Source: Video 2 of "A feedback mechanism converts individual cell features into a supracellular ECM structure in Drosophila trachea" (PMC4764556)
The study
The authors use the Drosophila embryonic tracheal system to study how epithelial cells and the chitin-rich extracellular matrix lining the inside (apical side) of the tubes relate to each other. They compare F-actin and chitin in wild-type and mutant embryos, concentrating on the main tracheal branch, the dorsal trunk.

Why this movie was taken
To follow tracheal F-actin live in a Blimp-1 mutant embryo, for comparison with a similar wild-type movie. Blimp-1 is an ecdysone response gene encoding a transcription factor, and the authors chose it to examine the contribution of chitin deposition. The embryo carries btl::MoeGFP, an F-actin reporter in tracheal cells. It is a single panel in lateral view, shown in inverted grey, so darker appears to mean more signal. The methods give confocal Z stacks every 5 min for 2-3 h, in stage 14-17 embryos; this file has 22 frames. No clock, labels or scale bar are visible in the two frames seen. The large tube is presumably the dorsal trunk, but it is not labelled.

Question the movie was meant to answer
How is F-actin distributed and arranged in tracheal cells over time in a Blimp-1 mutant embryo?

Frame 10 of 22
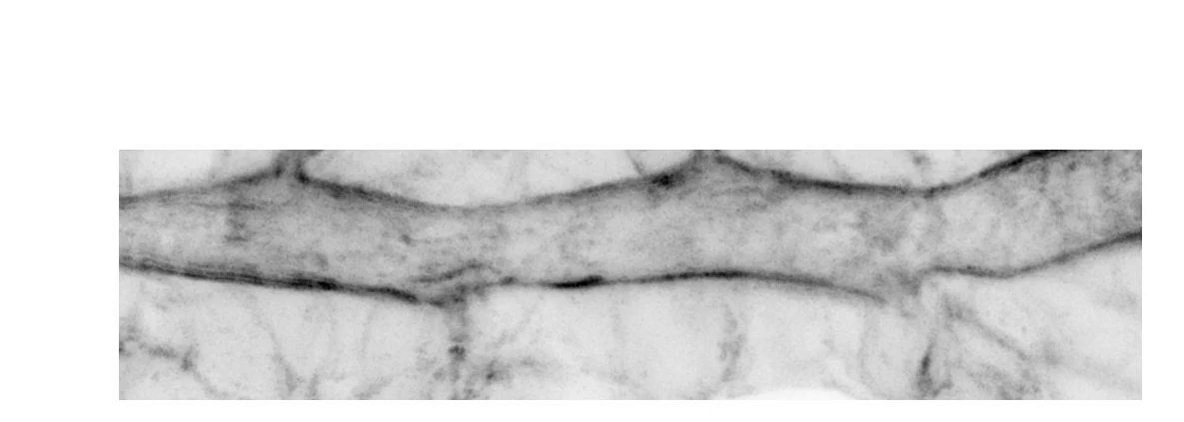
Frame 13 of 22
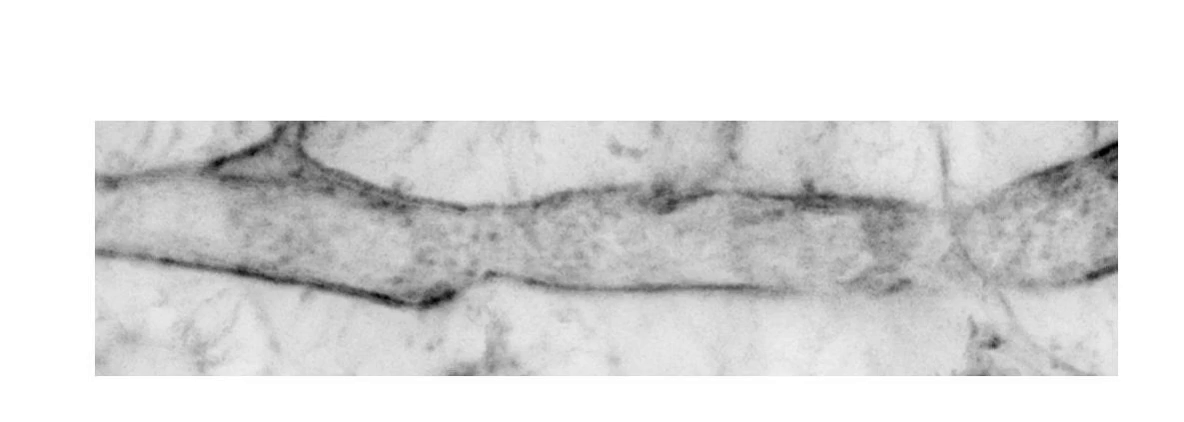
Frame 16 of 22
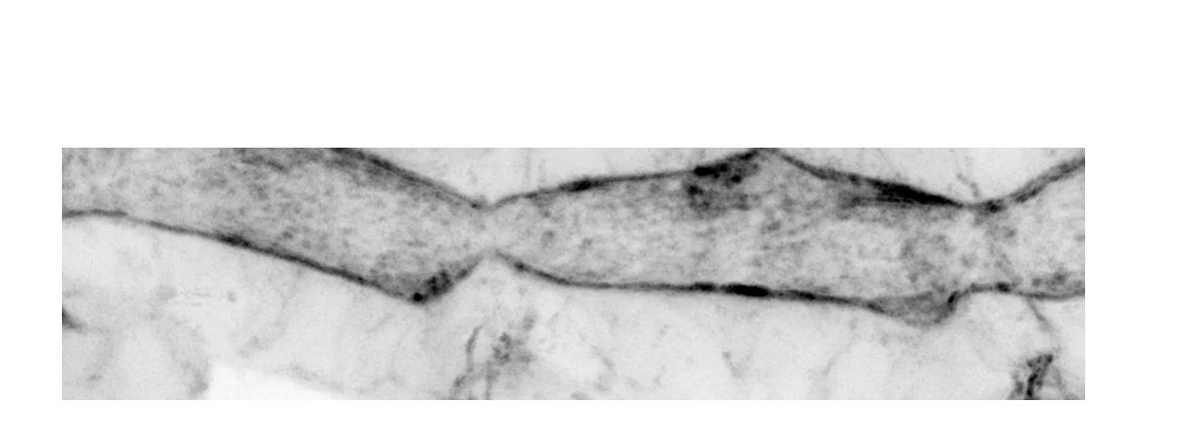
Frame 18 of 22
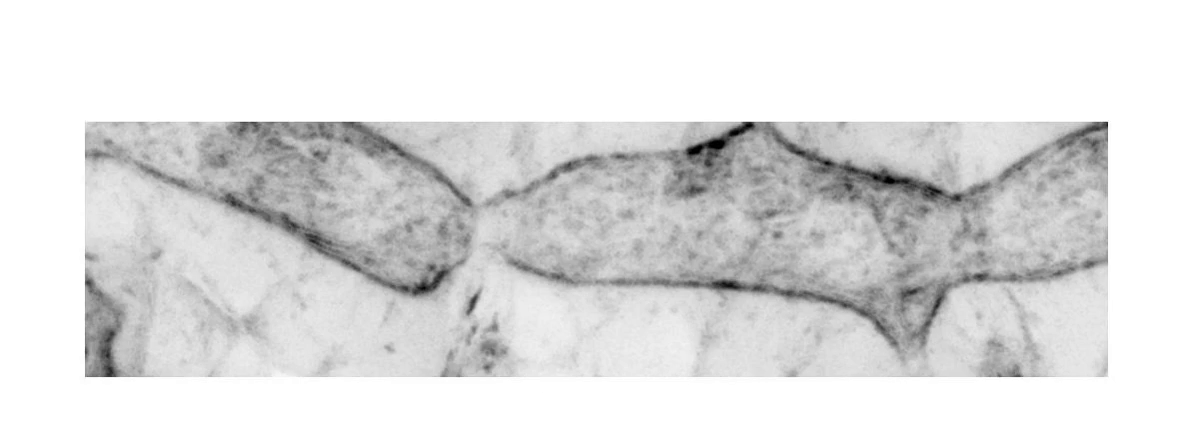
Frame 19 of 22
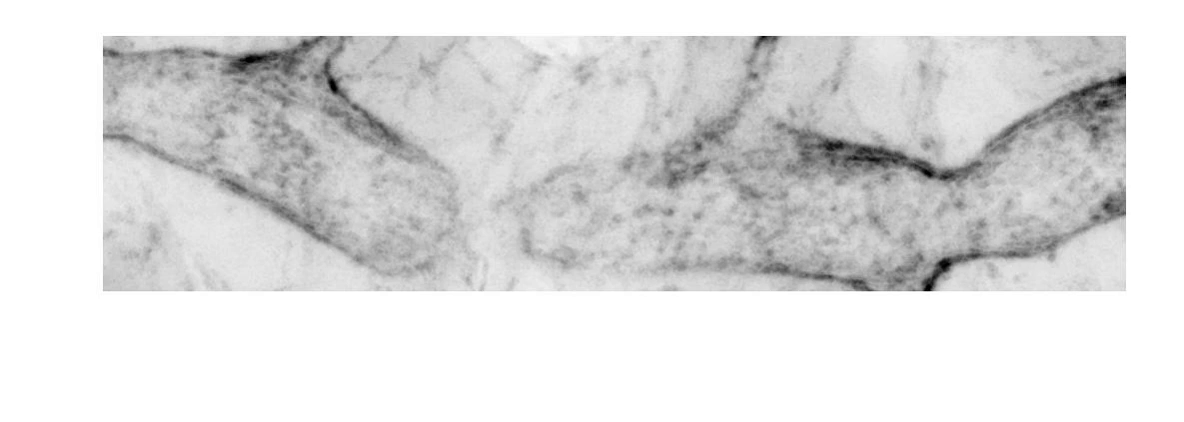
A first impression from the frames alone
Short actin streaks align along the tube, roughly at right angles to the rings expected in wild type, then disperse. Seen: granules give way to bold lengthwise or slightly oblique streaks in frame 15, finer and wider spread in 16, mixed with granules in 17 and a tangled mesh in 18. In frame 15 several short streaks lie stacked side by side with fairly even gaps. Inference: the cortex may still form bundles, perhaps even with a spacing, but lack the cue that orients them around the tube; this differs from having no capacity to order. Apical folds running lengthwise could look the same.

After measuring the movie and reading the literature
Lengthwise actin streaks in Blimp-1 mutant airway tubes
In one fly embryo lacking Blimp-1, the actin texture lining the main airway is weakly drawn out along the tube for most of the movie instead of wrapping round it as rings; the source paper already mentions lengthwise actin bundles in a third of such mutants, without pictures.

The deciding tests, single apical slices and a membrane or chitin marker, cannot be run on these projected movies, and there is one Blimp-1 embryo. What follows is about that embryo.

In wild-type trachea, apical actin begins as granules and ends as rings round the tube. The first reader saw, in a Blimp-1 mutant, streaks along the tube in frames 14-18 that dispersed. The streaks are real features of the image. In straightened tube faces, all 10 segment measurements in frames 14-18 are lengthwise, and 8 of 10 exceed every one of 16 wild-type pre-ring values. Moving further from the walls leaves 10 and 7 of 10, and the difference remains at matched tube width.

The timing was wrong. Bias is absent in frames 1 and 3, present in 18 of 18 measurements in frames 5-13, and no stronger at 14-18 (p=0.32). The later fall is partial: frames 19-22 are lower than 14-18 (p=0.017), but 8 of 8 stay lengthwise, and the overall trend is not significant. Even spacing was not found, though the test is weak.

Some results go against a clean reading. In left-segment frames 17, 18 and 20 the streaks lie closer to image horizontal than to the tilted tube, as motion smear would give; 8 of 11 tilted segment-frames favour the tube axis. Edges add a little signal in wild type. Before its rings show, the wild-type middle segment also reads slightly lengthwise at frames 27 and 29. Passive stretch is unlikely, since the tube mainly widened. Lengthwise membrane or cuticle folds stay possible: Figures 4F and 10G show chitin in that direction, and Figure 5C irregular protrusions.

The paper already knows the direction. It reports lengthwise actin bundles in 33% of 18 Blimp-1 mutants, data not shown, and cites this movie with the 67% lacking rings; the caption does not mention streaks. Transient bundles are described live only for kkv. Later work found wild-type clusters unoriented at stage 15.

Seen: a weak lengthwise texture for most of the movie. Untested: that it is bundled actin, that an orienting cue is missing while bundling survives, and that chitin is the cause. What is left as new is small: a live, early case of a phenotype already stated, in an embryo presented as having none. That the paper's two classes form one sequence is a guess.

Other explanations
(1) Lengthwise apical membrane or cuticle folds on which MoeGFP looks brighter, about 23%. For: chitin folds run lengthwise (Fig. 4F, 10G) and mutant membrane protrusions are irregular (Fig. 5C). Against: bias starts by frame 5 when the tube is narrow; timing of folds here is unknown. Not excluded.
(2) Motion or scan smear, about 10%. For: in the left segment frames 17 and 18 the streaks lie at -1 and +2 deg in the image though the tube is tilted 15-18 deg, and frame 20 at +4 deg with a tilt of 23; tilted patches fit the axis (0.76) barely better than horizontal (0.73); frame 8 background is +0.12. Against: 8 of 11 tilted segment-frames lie closer to the axis than to horizontal; image angle follows the axis (slope 0.80 +- 0.23); most background values are near zero or negative.
(3) Edge effect of the tube walls, about 5%: wild-type left segment falls from about 0.1 to about 0 in the narrow strip, so edges add some signal, but the mutant bias stays at 0.19-0.21.
(4) Passive axial stretch, about 2%.

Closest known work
PMC4764556 (source, opened): same mutant and same lengthwise direction, in 33% of embryos, no images; what is left as new is the time course in one live embryo that the paper cites as lacking rings. PMC10808230 (Nat Commun 2024, opened): wild-type actin nanoclusters randomly oriented at stage 15, then circumferential; DAAM loss gives a labyrinth; no Blimp-1 or lengthwise case in the passages read. PMC10564452 (emp, opened at passages): diffuse apical bundles, not lengthwise. PMC6522504 (Ptp10D/4E, Btk29A, WASH; abstract only): premature bundle disassembly. Hannezo 2015 and Hosono 2015, cited by the source, did not come up in the open searches and were not read.

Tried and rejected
Onset or peak confined to frames 14-18: rejected. Even spacing: not detected, with low power. Dispersal to an unordered state: not supported, only a partial fall that is not robust to strip width. Following single streaks between frames: best-match correlation clearly beat the flipped null in only a few of 18 pairs, so lifetimes are not measurable at this frame interval. Horizontal smear: disfavoured overall, but cannot be excluded for left-segment frames 17, 18 and 20.

